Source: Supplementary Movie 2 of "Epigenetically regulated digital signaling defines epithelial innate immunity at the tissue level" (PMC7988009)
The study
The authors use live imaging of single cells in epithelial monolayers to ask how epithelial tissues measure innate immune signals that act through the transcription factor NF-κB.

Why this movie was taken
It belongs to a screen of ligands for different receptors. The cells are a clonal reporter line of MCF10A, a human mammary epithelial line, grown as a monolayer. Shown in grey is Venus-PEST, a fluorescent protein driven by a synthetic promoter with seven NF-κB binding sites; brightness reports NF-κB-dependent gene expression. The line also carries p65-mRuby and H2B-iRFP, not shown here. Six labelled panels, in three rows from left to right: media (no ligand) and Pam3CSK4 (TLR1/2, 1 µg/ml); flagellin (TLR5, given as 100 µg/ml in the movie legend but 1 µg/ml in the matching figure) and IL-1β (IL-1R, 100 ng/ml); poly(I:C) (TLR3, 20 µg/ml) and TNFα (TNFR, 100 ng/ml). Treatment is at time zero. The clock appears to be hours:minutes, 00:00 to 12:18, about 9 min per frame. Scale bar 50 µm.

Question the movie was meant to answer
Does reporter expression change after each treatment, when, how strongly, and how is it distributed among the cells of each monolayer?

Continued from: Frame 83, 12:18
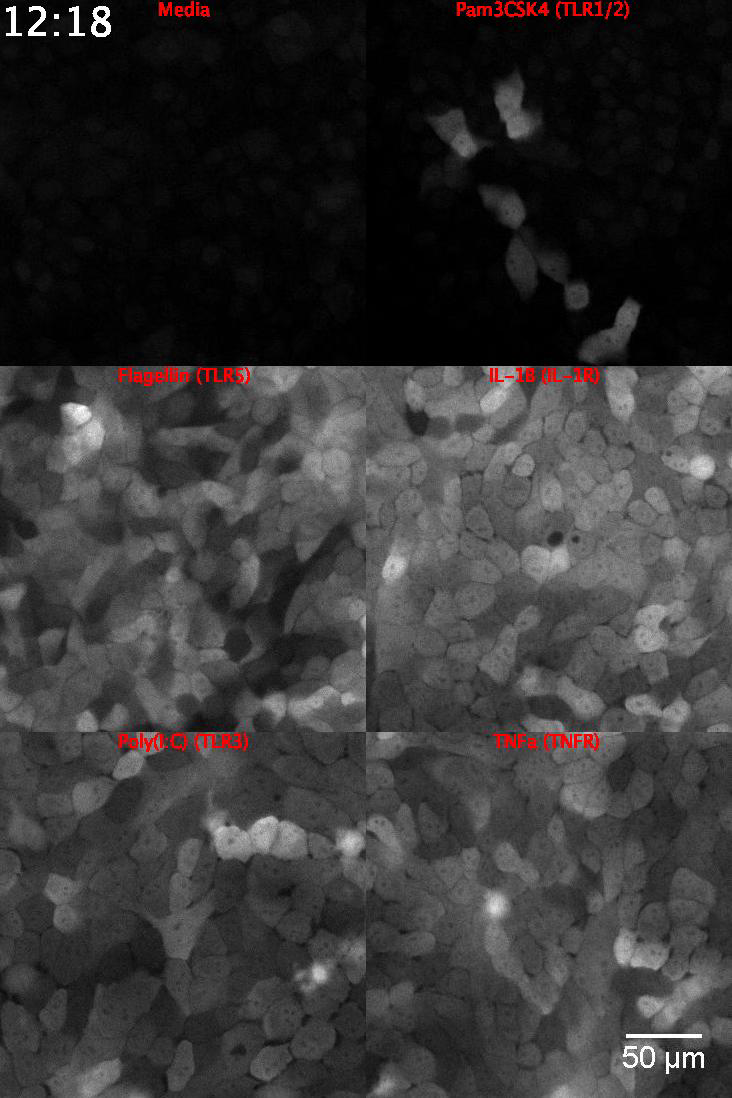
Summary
Each epithelial cell senses ligand through its own receptors. IL-1R, TLR1/2 and TLR5 generally signal through MyD88, TLR3 through TRIF, and TNFR through TRADD and RIPK1. All converge on IKK, IκB loss and p65 entry into the nucleus, which drives Venus-PEST. Cells start dim but uneven at 00:00. IL-1β and TNFα cells raise Venus together from about 00:50, a lag that fits transcription, translation and maturation; flagellin cells follow about 15 minutes later and poly(I:C) cells about an hour later, near 02:00. About ten Pam3CSK4 cells brighten from about 02:06, then divide and keep expressing while their neighbours stay dark. The four broad responses keep rising past 06:00, when poly(I:C) equals TNFα. Flagellin and IL-1β cells then level off, TNFα cells rise until about 09:00, and flagellin cells fall first, from about 07:12. Late dimming is shared by media cells, so only the extra flagellin loss points to PEST-driven loss exceeding synthesis. Rounding before division causes brief flashes throughout. A few cells in poly(I:C), TNFα and flagellin probably die.

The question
The movie answers clearly for presence, timing and pattern, partly for strength. Media cells never rise. IL-1β and TNFα act first and broadly, IL-1β to a higher level. Flagellin activates most cells as strongly as IL-1β by 04:21, with dark cells persisting. Poly(I:C) gives a broad response that is later rather than weak, ending slightly below TNFα. Pam3CSK4 gives an all-or-little split: a few bright cells, covering about a tenth of the field, that recruit no neighbours (02:51 to 12:18). Strength is uncertain because there is one field and dose per ligand, the flagellin and IL-1β fields start brighter than the rest, brightness steps are shared by all fields, and the flagellin dose is reported inconsistently. p65 entry is not shown.

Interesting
Pam3CSK4 responsiveness passes through division: daughters stay bright by 04:21 and 06:00. Uneven, inherited TLR2 or co-receptor levels could explain this, as could uneven ligand access. I am sure of the pattern but not the cause, since daughters also inherit Venus. Test by sorting bright and dark cells, resting and rechallenging them, and staining TLR1 and TLR2.

Dark cells in the flagellin sheet stay at about a third of the typical level for hours, and one IL-1β cell at about 40%. They could lack receptor, or signal normally but have silenced the reporter; stray light from neighbours hides whether they make any Venus. p65-mRuby in the same cells, or RNA-FISH for an NF-κB target, would separate these.

Venus far outlasts the first p65 pulse. In the companion TNFα movie of this line, p65 is nuclear within one frame of dosing and back in the cytoplasm within about an hour, yet Venus rises for over 12 hours. With a PEST-tagged reporter that implies continued synthesis, from stable mRNA or low residual nuclear p65; I cannot tell which. Test by blocking transcription or IKK at 2 hours.

